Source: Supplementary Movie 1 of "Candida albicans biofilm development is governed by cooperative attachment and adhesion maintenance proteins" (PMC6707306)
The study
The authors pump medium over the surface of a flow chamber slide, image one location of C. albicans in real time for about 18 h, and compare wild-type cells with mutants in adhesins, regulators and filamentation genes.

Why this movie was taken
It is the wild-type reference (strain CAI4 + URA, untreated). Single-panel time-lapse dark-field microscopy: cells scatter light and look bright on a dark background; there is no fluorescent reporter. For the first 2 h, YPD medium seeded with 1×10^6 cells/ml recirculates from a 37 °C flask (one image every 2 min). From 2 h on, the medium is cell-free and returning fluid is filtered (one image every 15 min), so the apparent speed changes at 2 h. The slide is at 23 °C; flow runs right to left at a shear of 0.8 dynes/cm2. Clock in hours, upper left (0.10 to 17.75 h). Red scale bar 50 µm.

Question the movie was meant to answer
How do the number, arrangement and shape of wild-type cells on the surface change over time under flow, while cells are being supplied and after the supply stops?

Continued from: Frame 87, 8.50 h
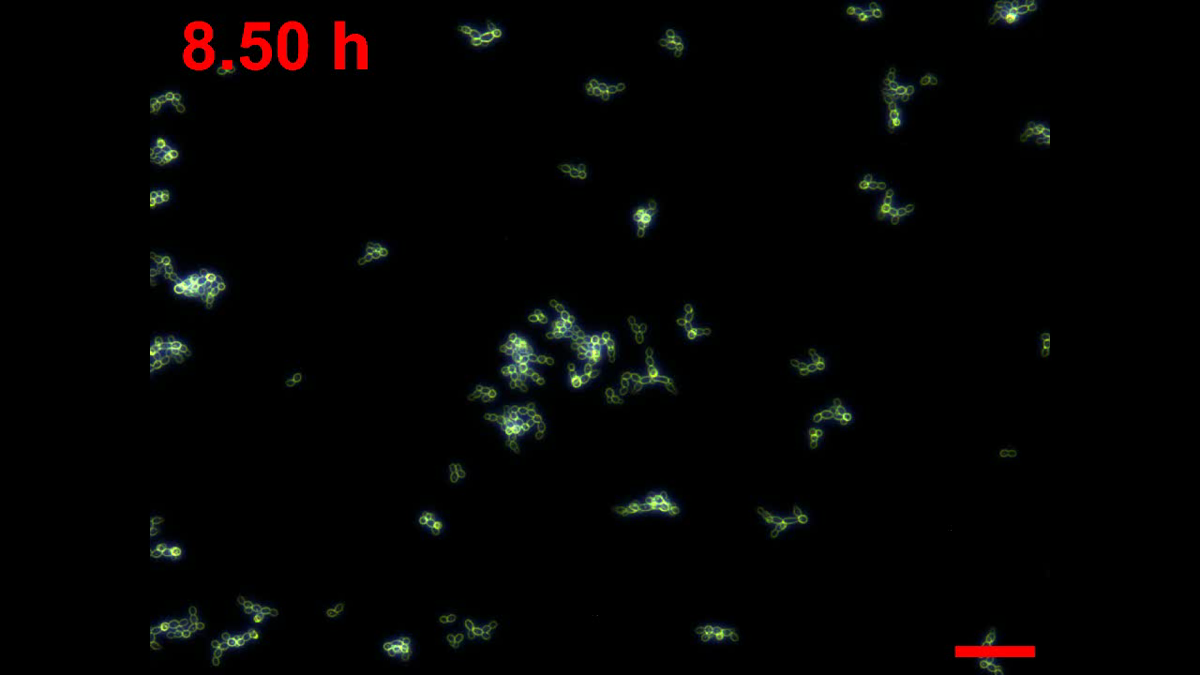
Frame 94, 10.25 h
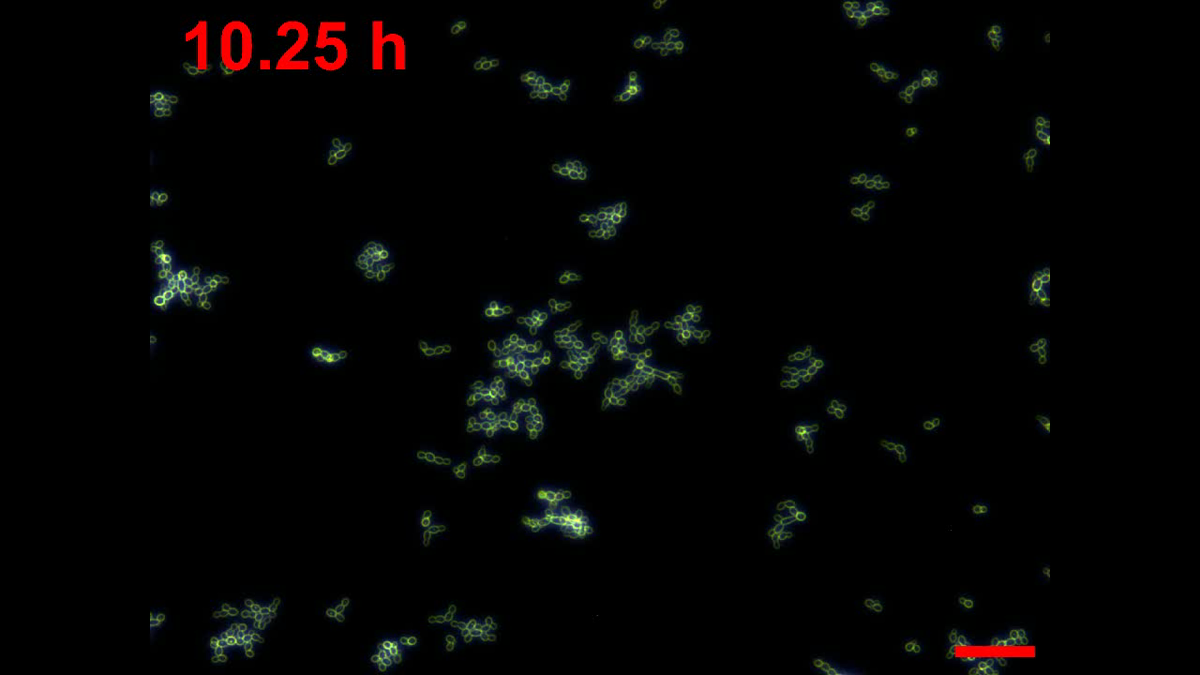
The clusters are cycling between crowded growth and sudden rearrangement, but this time much of the released biomass stays on the slide. At 9.00 h another burst shifts or reshapes about half the groups in the field within 15 minutes. The thickened patch fragments lose their bright stacks while their footprint widens into a loose, mostly single layer. This supports the idea that daughters had been crowded upward; most probably spread and re-bonded, though some loss is likely.

Growth then continues between disturbances. Two small groups upstream of the patch gain cells in place, each roughly doubling by 10.25 h, and the chain containing narrow, elongated cells stays anchored while oval daughters fill its downstream side. A doubling time near two hours would fit, unless capture contributed.

Other bonds fail: the patch separates further by 9.75 h, and another burst by 10.25 h removes a chain that had been caught by 9.25 h on the upstream side. Small groups appear on bare slide, probably resettled fragments, returning group number to about sixty. Clear hyphae remain absent.

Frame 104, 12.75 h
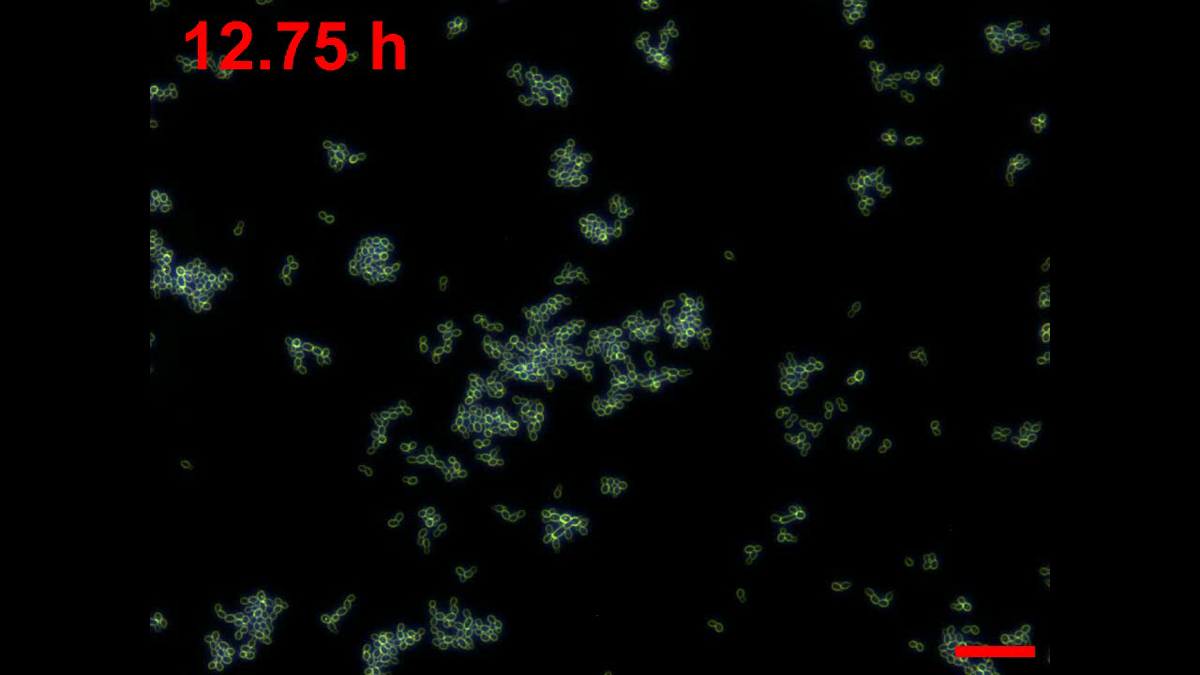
Division is now turning scattered chains into compact, mostly single-layer colonies, while disturbances shed small pieces that settle nearby. The clearest clonal growth is in the rounded cluster downstream of the patch: it stays anchored and adds cells steadily, from about 17 to about 30, forming a packed disc. This fits doubling in roughly 2.5–3 h, with daughters probably binding sisters and slide. Two clusters near the lower downstream corner also broaden.

The patch's fragments fill their gaps and partly fuse. Bright crowded spots at 12.00 h flatten by 12.25 h with its footprint retained, again suggesting that raised daughters spread and re-bond.

Tall stacks remain vulnerable: the bright clump below the patch loses cells by 10.50 h, refills, and loses more by 11.75 h. Pairs and trios scatter across bare slide in steps at 11.75 and 12.25 h, raising groups from about sixty at 11.50 h to between eighty and ninety; they are probably detached daughters or fragments, some from upstream of the field.

Cells remain mainly budding yeast without clear hyphae. The cool slide probably contributes: in the same flow system, wild-type cells stayed as yeast clusters at room temperature but grew hyphae at 37 °C (PMC5715965).

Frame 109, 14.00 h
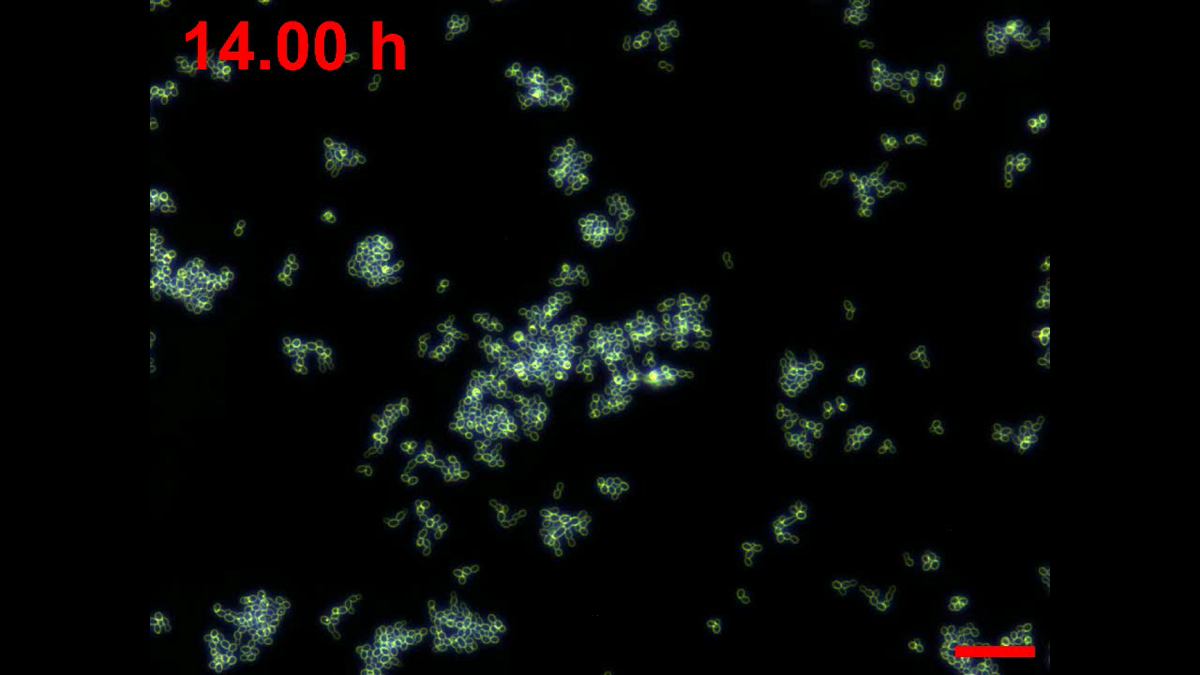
The colonies are in another quiet growth phase, and division now builds upward as well as outward. Limited reshuffling comes first: by 13.00 h a cluster near the upper edge has split into adjacent pieces and a few small groups have moved or resettled. After that nearly every group holds, and the total eases slightly into the low eighties as growing neighbours merge.

Small groups add buds in place, several pairs becoming trios or quartets. In crowded colonies the footprint barely widens, yet bright, overlapping cells multiply, especially from 13.50 h. The rounded cluster downstream of the patch shows this well, as does the patch itself. The gradual, widespread change favours daughters being lifted by packed, anchored neighbours, rather than a burst of capture. Hidden layers prevent testing whether the earlier 2.5–3 h doubling persists.

One chain on the patch's upstream side thickens faster, its blurred, intense centre suggesting a raised stack; capture may contribute there. These upper cells probably have few slide bonds, so they should be the most vulnerable to a new disturbance. Clear hyphae remain absent.

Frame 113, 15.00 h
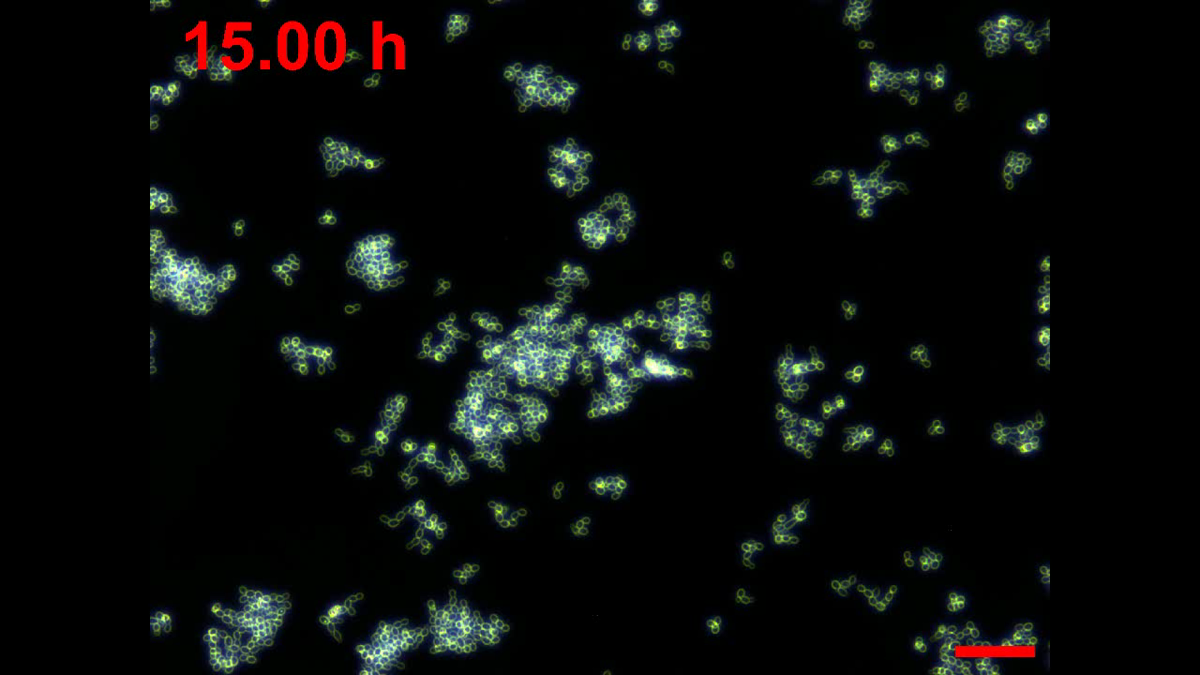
Division keeps adding cells, while bonds fail colony by colony rather than across the field. A low cluster below the patch, about 20 cells including narrow, elongated ones, slips and pivots about 15 µm by 14.25 h, leaves a trio behind, and is gone by 14.50 h. Its neighbours stay put, so its own anchorage probably gave way in two steps, a few bonds briefly holding it. Two pairs new to bare slide by 14.50 h are probably shed cells.

Meanwhile the rounded disc and the patch grow more crowded and brighter with little spreading, and lone pairs become trios, consistent with continued division. By 15.00 h a colony upstream of the disc loses its bright centre, leaving a ring, and the bridge between two upstream patch fragments thins to a short chain.

Yet the raised stack on the patch's upstream side intensifies, so height alone does not predict loss as I suggested at 14.00 h. Clear hyphae remain absent.

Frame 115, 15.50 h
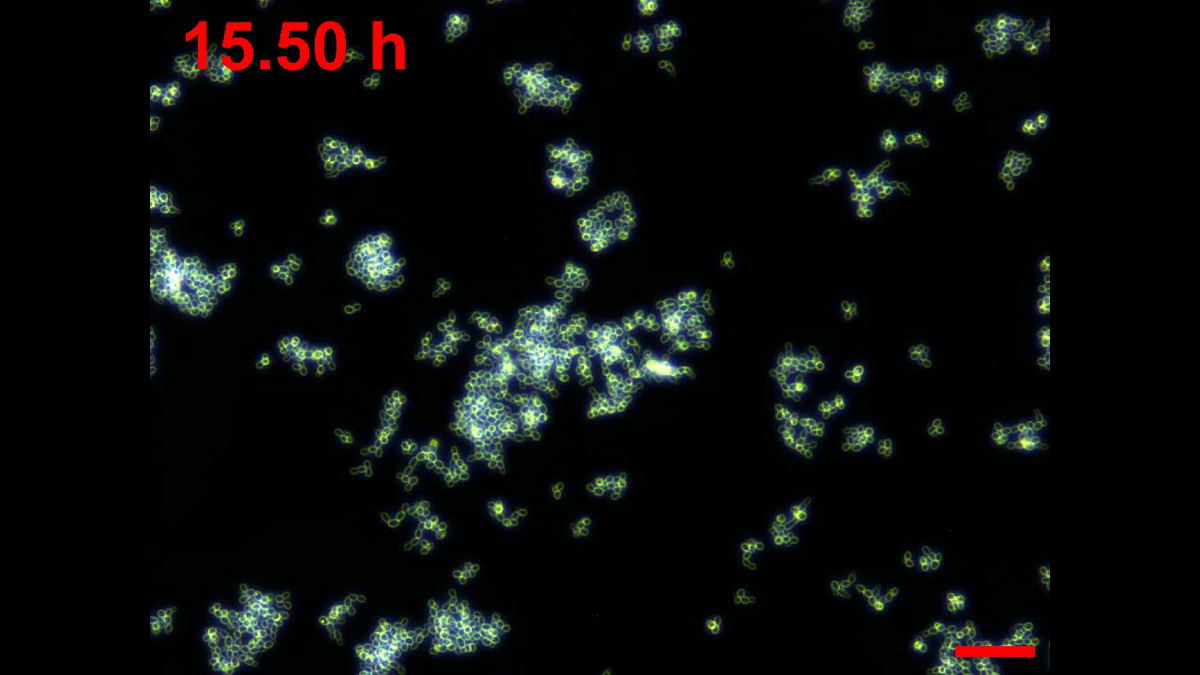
The colonies now rearrange mainly from the top: crowded upper cells shift while the cells bonded to the slide hold. Up to 15.25 h nearly every group stays in place. By 15.50 h several separate colonies have reorganized within their old footprints, too quickly for division, while nearly all the small, low groups between them are untouched. A mild flow disturbance that moved only raised cells would explain this, but so would crowded layers giving way under their own growth; the frames do not decide.

The colony just upstream of the patch loses its dense, overlapping side and becomes a more even, mostly single-layer ring, while its neighbour ring gains a bright pile. Inside the patch, bright crowding moves between fragments and gaps open. Cells were probably passed between sites or re-bonded beside their sisters, with only small losses. One low chain loses a raised cell, and a trio new to bare slide lies downstream of another chain, probably a shed piece.

The raised stack on the patch's upstream side stretches along the flow by 15.25 h, then looks compact again, which suggests flexible cell–cell bonds. Cells remain mostly oval yeast; clear hyphae are absent.

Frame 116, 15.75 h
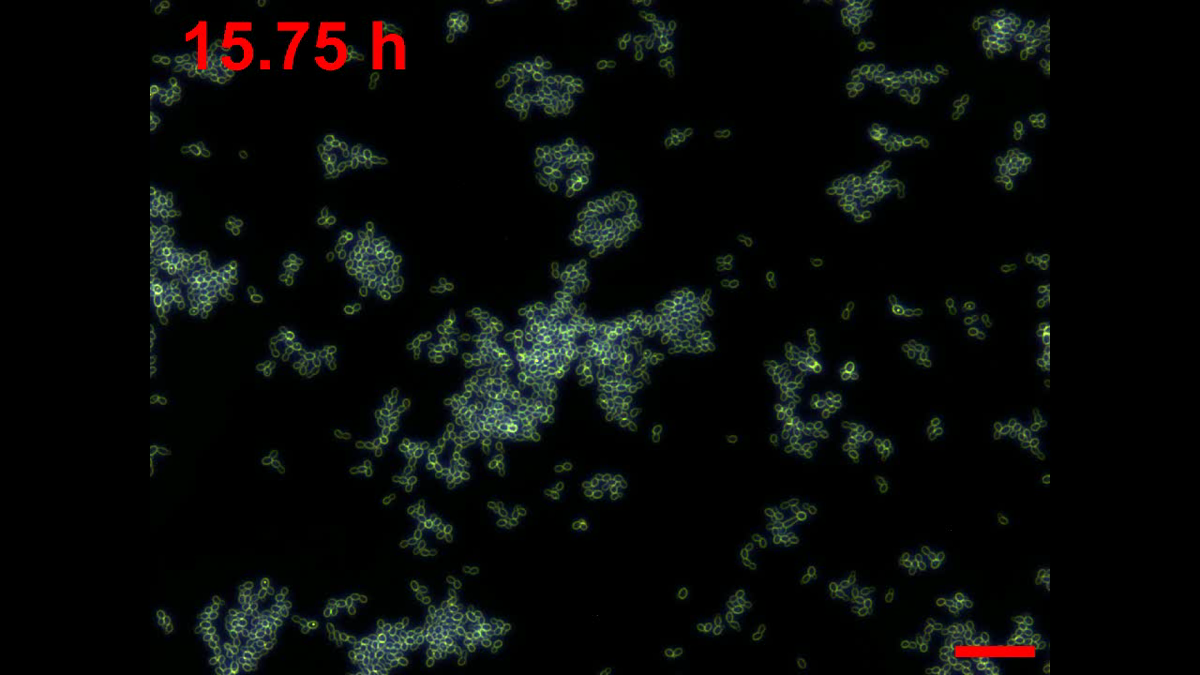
The colonies collapse into monolayers across the whole field: within 15 minutes the upper cells are stripped off or laid flat, while most slide-bound footprints survive. Nearly every crowded spot is gone and individual cell outlines are distinct. Dimmer imaging alone could not explain this, because cells have also moved. The patch closes many gaps and its fragments join more continuously, while the rounded disc loosens into an oval, so some upper cells probably dropped beside their sisters and re-bonded.

Others left. The raised stack on the patch's upstream side has vanished, leaving its site bare, so its earlier persistence was only a reprieve, and height does appear to carry risk. Some two dozen single cells and small groups now dot bare slide, many upstream of the patch, so these probably came from colonies farther upstream, some perhaps outside the field.

This synchrony again favours a flow disturbance, stronger than at 15.50 h. Cells remain budding yeast without clear hyphae.

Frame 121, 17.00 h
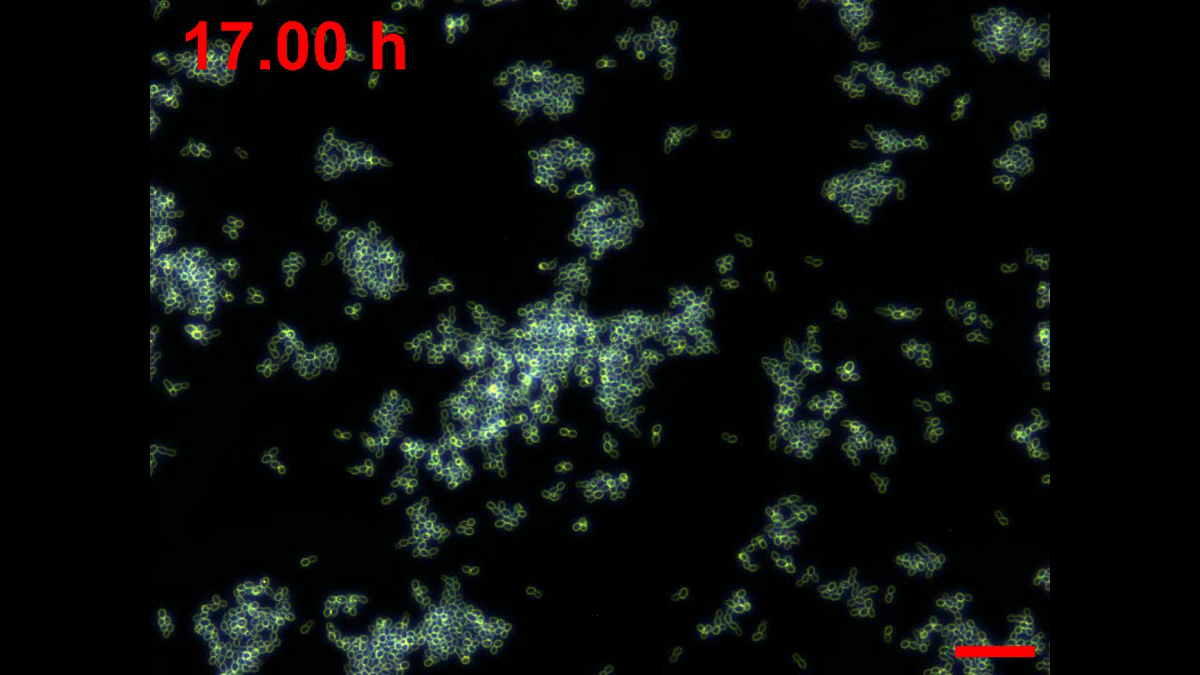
The survivors of the collapse are rebuilding by division, and the cells it scattered act as new founders: several lone yeast on bare slide now carry a bud or have become pairs. Up to 16.25 h most groups hold while colonies fill in place.

By 16.50 h another sudden rearrangement intervenes, too fast for growth. The oval ring upstream of the patch closes its central gap, its neighbour opens and a pair lies between them, and the colony near the downstream edge draws into a compact mound, shedding small pieces. The patch's upstream fragment loosens, while pairs and trios appear on bare slide nearby. Most footprints survive, so this was probably a milder disturbance than at 15.75 h.

From then on most groups hold again. The patch's downstream lobe becomes crowded and bright by 17.00 h, and the rounded disc packs tighter, probably as confined daughters are pushed upward, rebuilding the weakly anchored layer just lost. Cells remain mostly oval yeast, with a few elongated ones and no clear hyphae.

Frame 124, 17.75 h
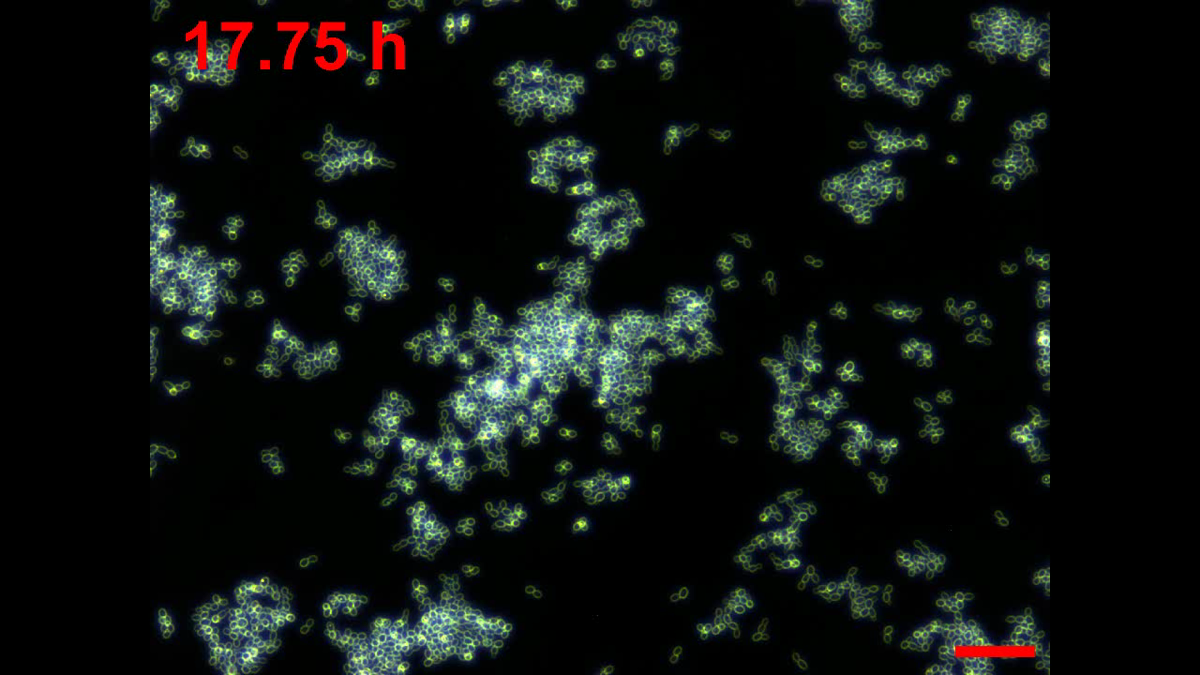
Division and local rearrangement continue in colonies that mostly hold their place. The patch grows more crowded, with a bright raised pile building downstream of its centre by 17.75 h, probably from daughters lifted over bound sisters, although cells shifted from nearby could contribute.

Cohesion is still uneven. The patch's downstream arm loosens by 17.25 h, and by 17.50 h its link to the upstream lobe has thinned. Over the same half hour the oval colony that closed its gap at 16.50 h opens back into a ring, so that closure was temporary: its central cells were probably poorly bonded to the slide. A colony at the downstream edge also loosens. Single groups lose or gain a cell or two, and few pieces settle on bare slide.

After nearly 18 h, the wild type here is a patchwork of mostly low yeast colonies, repeatedly built by budding and reworked by detachment and resettlement. Some cells are elongated, but no clear hyphae formed at 23 °C.

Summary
*C. albicans* colonizes the slide through arrival, cell–cell capture, budding, detachment and resettlement. While cells were supplied, six small yeast groups at 0.10 h became just over sixty by 1.60 h. From about 0.73 h, residents also caught passing cells, probably through wall adhesins, and some piled into tall clumps; after 1.10 h this capture added more biomass than seeding. By 2.75 h, after the supply stopped, the tallest clumps had detached and most other groups had shifted or changed. Growth then alternated with abrupt rearrangement; a burst by 6.50 h reduced groups to the high forties, and another by 7.25 h removed nearly a third of the remaining cover. From 7.25 h, anchored survivors budded into colonies, and shed pieces resettled nearby, bringing groups to eighty or ninety by 12.75 h. Crowded daughters were probably pushed upward; at 15.75 h these upper layers collapsed across the field, mostly sparing slide-bound footprints and scattering cells onto bare slide. Several of these budded during rebuilding. At 17.75 h the result is a patchwork of mostly low yeast colonies around one large patch, much as reported for this strain at room temperature (PMC5715965).

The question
During supply, number rises by seeding and then mainly by capture, while arrangement changes from scattered small groups to groups plus stacked clumps (0.10–2.50 h). After supply stops, clumps are lost, group number fluctuates, and budding builds broad colonies while shedding creates satellites (8.50, 15.00, 17.75 h). Shape remains yeast: many daughters are elongated by 2.50 h, but oval cells predominate later and clear hyphae never appear. Obvious germ tubes in the companion Δals1/3 movie, imaged the same way, show that hyphae would have been recognizable. The movie answers number partly, since stacking hides cells and 15-min gaps obscure capture and resettlement; arrangement clearly; and shape fairly clearly, though elongated buds and pseudohyphae are hard to separate. It shows one location and does not test which adhesins act.

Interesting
1. Early buds and elongated daughters often point upstream, with rounder cells downstream (0.60–2.50 h). Several bound groups put out the bud from their upstream end without turning, so mothers need not swing round afterwards; the upstream cell may be the better anchored one and bud from its free pole. Nearly all germ tubes in the Δals1/3 movie also point upstream, so Als1 and Als3 are probably not required. The pattern is clear, the cause speculative. Reverse the flow and label birth scars and old walls.

2. Several colonies become rings; one opens, closes and reopens (15.00–17.75 h). Central cells may lose slide contact under crowding while the edge stays bonded. Ring formation is certain, the mechanism only plausible. Confocal side views and contact imaging of labelled cells would test it.

3. Distant colonies rearrange within the same 15-min interval (2.75, 9.00, 15.75 h). Other runs show such steps at other times: many Δals1/3 groups shed daughters together at 9.75 h, and several rapamycin-treated wild-type groups change together at 15.00 h. Intermittent bubbles or pressure pulses in the apparatus probably expose weak bonds, but coordinated weakening remains possible. I am moderately confident. Record pressure and fast video, then impose defined shear pulses and compare survival of low and stacked cells.

